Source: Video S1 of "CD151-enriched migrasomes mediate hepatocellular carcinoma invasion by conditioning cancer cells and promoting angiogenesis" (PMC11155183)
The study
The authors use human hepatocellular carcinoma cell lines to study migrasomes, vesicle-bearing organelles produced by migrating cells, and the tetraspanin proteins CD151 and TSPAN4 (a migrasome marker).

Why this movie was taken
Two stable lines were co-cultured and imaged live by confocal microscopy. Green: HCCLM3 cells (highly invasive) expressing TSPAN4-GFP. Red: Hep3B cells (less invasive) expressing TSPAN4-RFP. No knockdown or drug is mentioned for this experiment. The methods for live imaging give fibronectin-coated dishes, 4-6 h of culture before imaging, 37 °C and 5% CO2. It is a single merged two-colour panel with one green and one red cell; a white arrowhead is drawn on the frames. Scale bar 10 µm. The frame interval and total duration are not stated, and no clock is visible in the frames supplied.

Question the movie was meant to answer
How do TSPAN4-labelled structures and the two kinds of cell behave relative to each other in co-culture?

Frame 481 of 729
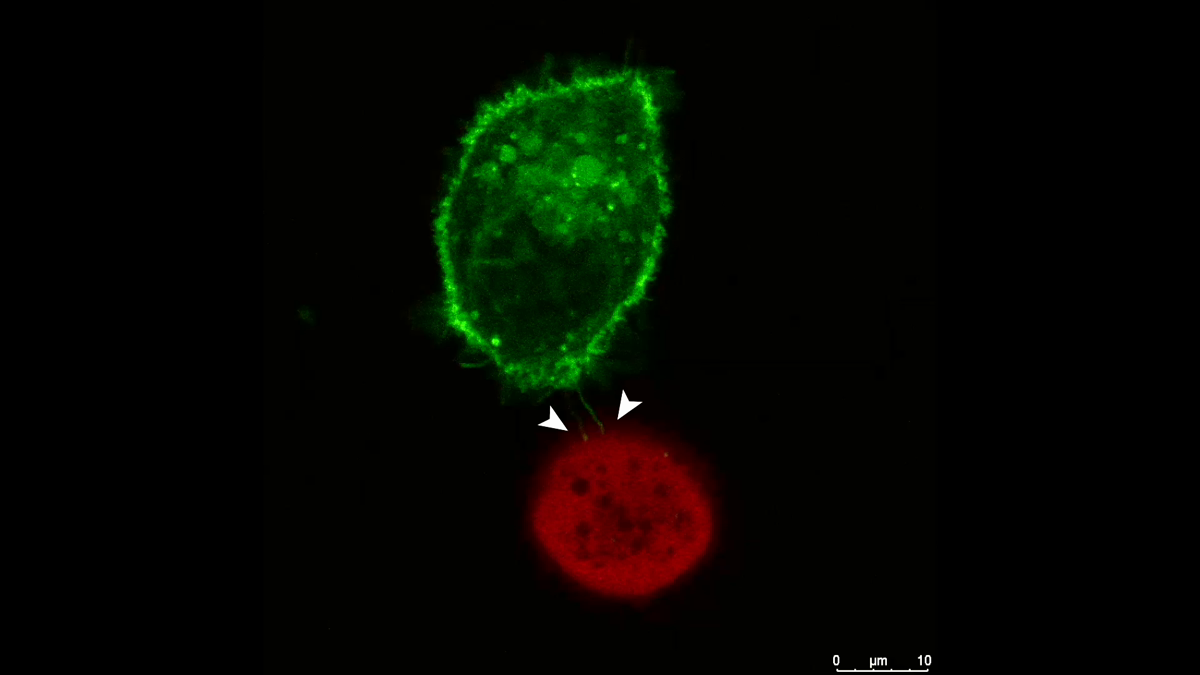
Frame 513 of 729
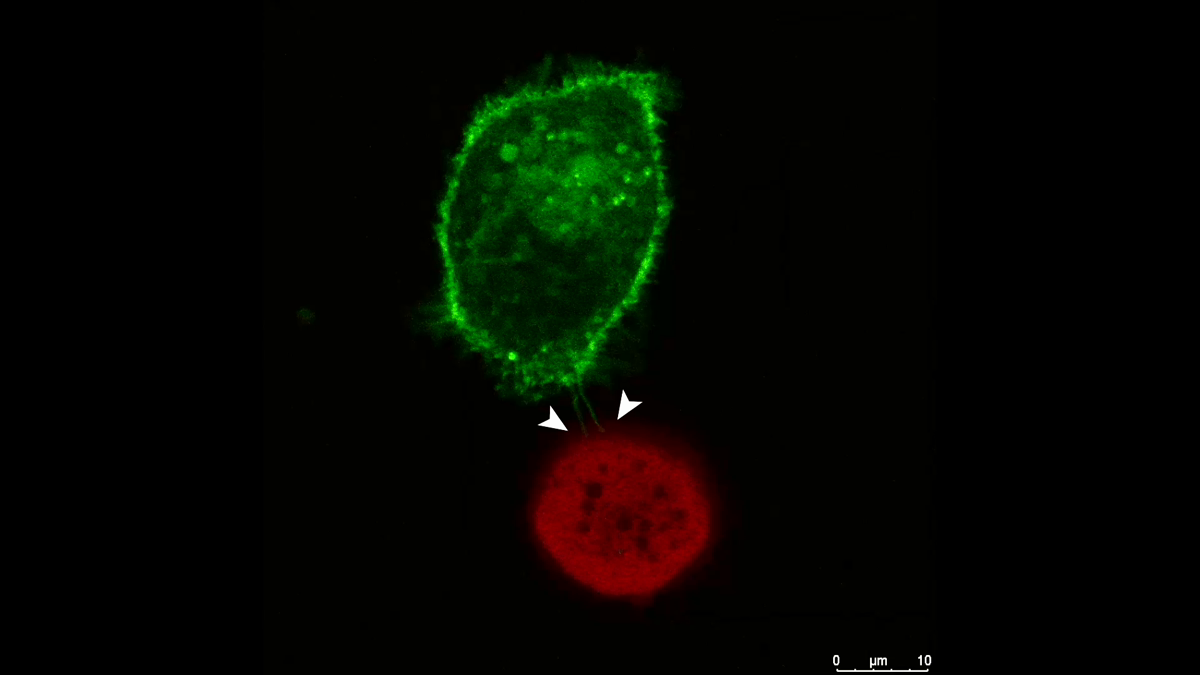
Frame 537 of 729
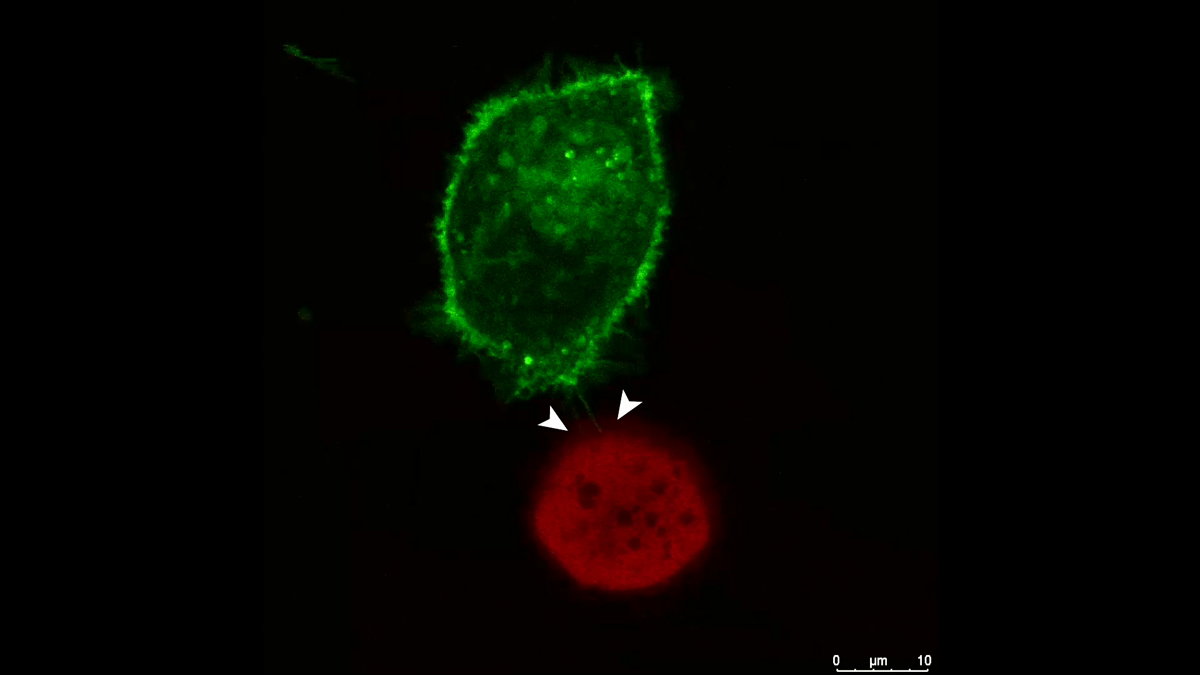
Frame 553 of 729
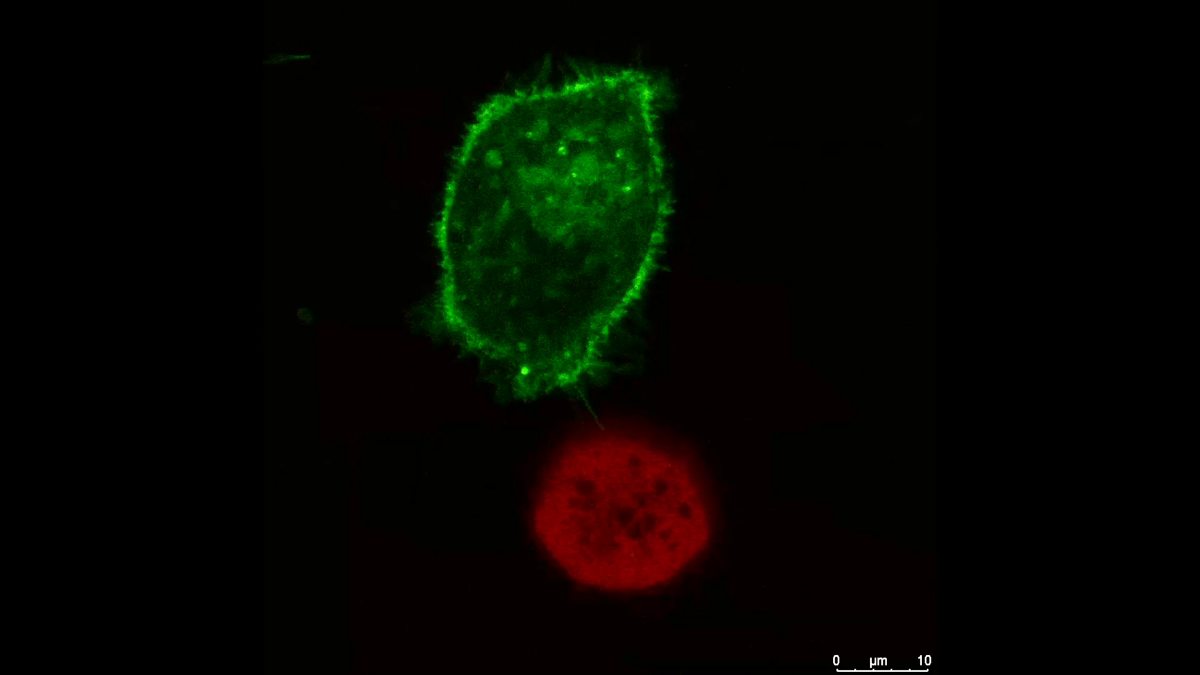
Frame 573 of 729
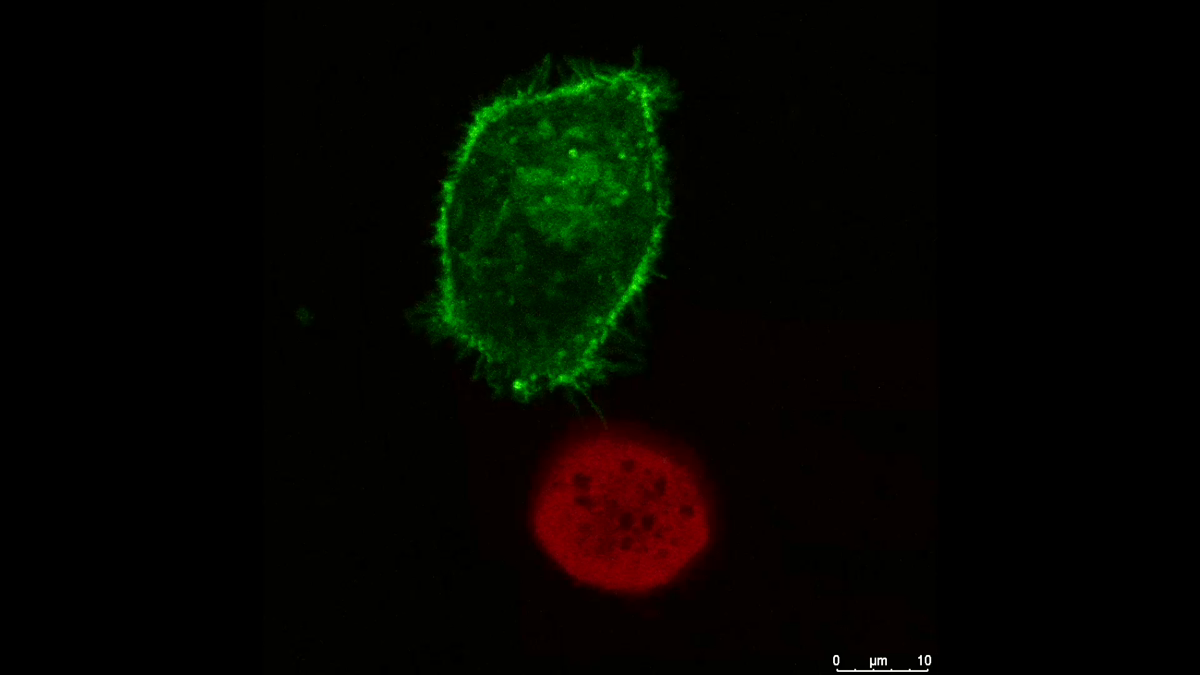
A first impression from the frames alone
A compact TSPAN4-GFP punctum appears on the Hep3B rim, later lies 1.5-2 µm inside it, then moves along the margin rather than toward the cell centre. Seen: a GFP spot shows at the rim (476-497), drops out, is bright inside the edge by 597, stays nearly in place to 683, then shifts about 2 µm sideways, parallel to the edge, by 725. It shifts more than the nearby dark gaps. Inference: Hep3B may have captured HCCLM3 membrane without the donor migrating away. The path would fit an early endosome held in the cortex and then run along cortical tracks, or a particle surfing on the Hep3B surface. The punctum is not at a process tip, so any transfer would need a second, unseen release route (fluid-borne vesicle or out-of-plane process).

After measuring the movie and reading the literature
Green dot on red cell, origin unproven
One tiny green dot, which the authors mark as a vesicle swallowed from the neighbouring green cancer cell, shows on the red cell 6.6 µm from the nearest visible contact point while both contact points are still lit, then moves inward and back and forth along the edge; the movie cannot show where it came from or whether it is inside.

The decisive tests cannot be run on this file: there is one plane, no membrane marker, no Hep3B-alone control, no clock, and one bright dot in one cell pair. Everything below is limited to that dot.

The dot is real. In the margin sector it is detected in 15 of 18 images from frame 463 on, faintly at the rim at first, lost for three images, then bright from frames 583-613 to the end. The donor cell hardly brightens meanwhile, so display gain is not the cause.

It did not necessarily arrive at 463. Three earlier images (375, 389, 403) show fainter marks on the same margin, two of them about 1 µm or less from the 463 position, and other weak dots sit in Hep3B from frame 1. This went against my reading, and I lowered the odds of donor origin to about 50%.

The reported path is half right. If it is one object, it first moves inward, from 8.1 to 5.9 µm from the cell's centroid, and afterwards keeps its radius while moving left, then right, with last steps of 1.2, 0.5 and 1.9 µm. Vacuoles around it move 0.23 µm or less per step by a method that recovered four of four imposed shifts.

At 463 the dot lies 6.6 µm from the nearer process tip, and both tip beads are lit. The right bead then vanishes in the same step that the dot brightens, and the left bead later; this coincidence is compatible with bead release, but the earlier coexistence at a distance speaks against the simple order implied by Fig. 4a.

The paper already arrows this dot, including its late shift, and calls it an engulfed migrasome. Its total green is like that of a tip bead, which fits donor membrane but does not prove it. Colour gives mixed evidence. Internalisation is about 28%, surface or underside 22%, an endogenous granule 30%, the rest unknown. Endosomes, cortical tracks and a second release route are untested ideas. Engulfment of migrasomes by neighbours and slow peripheral motion of internalised vesicles are known.

What remains is a caution: in this single example, the marked dot appears before the tip beads go and away from them, so the figure does not show a tip bead entering the cell. A z-stack with a membrane dye, surface GFP quenching and Hep3B alone would settle it.

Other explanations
1. Internalised vesicle/early endosome near the cortex (about 28%). For: projected depth 1.9-2.9 µm, inward then lateral motion; slow peripheral stage known for endocytosed EVs. Against: no inside/outside test; RFP is diffuse and does not outline the membrane; lateral motion reverses.
2. Particle on, under or over Hep3B (about 22%). For: projected depth is not internal depth; the plane changes over the movie. Against: nothing decisive.
3. Endogenous Hep3B granule (autofluorescent or bleed-through) moving into focus (about 30%). For: earlier marks at 375, 389, 403; deeper puncta from frame 1. Against: far brighter than the others; red excess 144-461 against green 1,128-1,928 from 597, so simple RFP bleed-through is unlikely. But red excess exceeded green at 463 and 553 (356 v 225; 329 v 79), which goes against GFP at those faint points; compression makes colour unreliable.
4. Different donor or debris, or something else (about 20%).
Overlapping questions: rim and inner spots being different objects, about 30%. Punctum being a bead cut from a marked tip, about 10%: the right bead is gone at 477 just as the punctum rises 14 to 37, and the left bead goes after 493; but at 463 the punctum coexists with both beads, 6.6 µm away.

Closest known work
Nearest: PMC11155183 (source; opened): same punctum, called an engulfed migrasome. Left as new: only the description of its offset, earlier rim spot and path, n = 1.
PMC8026638 (opened): says intact migrasomes are often engulfed by surrounding cells and shows mRNA/protein transfer with purified migrasomes; does not treat off-contact arrival in the text returned.
PMC9733225 (passages opened): TSPAN4-GFP migrasomes, added in medium, taken up by mCherry RPE; about 1 µm, not co-culture.
PMC13500725 (passages opened): HCC cells take up added migrasomes by macropinocytosis.
PMC9982592 (passages opened): slow-fast-slow path of endocytosed small EVs; tracked at known intervals.
PMC11257967 (passages opened): review of protrusion-tip scission and transfer. PMC10585809 (passages opened): macrophage filopodial tip vesicles given to fibroblasts. PMC11903687: search abstract only.

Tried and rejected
Display gain: rejected. Drift: my phase-correlation estimate failed its control (imposed 5,-8; returned 0.4,-7.0) and is dropped; block matching passed 4 of 4. Tip-bead fading as evidence of focus: low values at 331-375 in a check partly reflect the tip leaving my box, so I no longer claim that beads fade and return there; what stands is a fall to 49 at 127 and a rise to 83 at 141 across a focus/order jump. The same box limit affects a check after 493; bead loss was checked by eye. Splices: jumps at 59, 141, 167, 389, none as large within 463-729. Colour test: mixed and unreliable. Detections of peak 5-9 after 597 are mostly noise. A check crashed and was rerun as a check. Not runnable: inside/outside, Hep3B alone, z, speed.

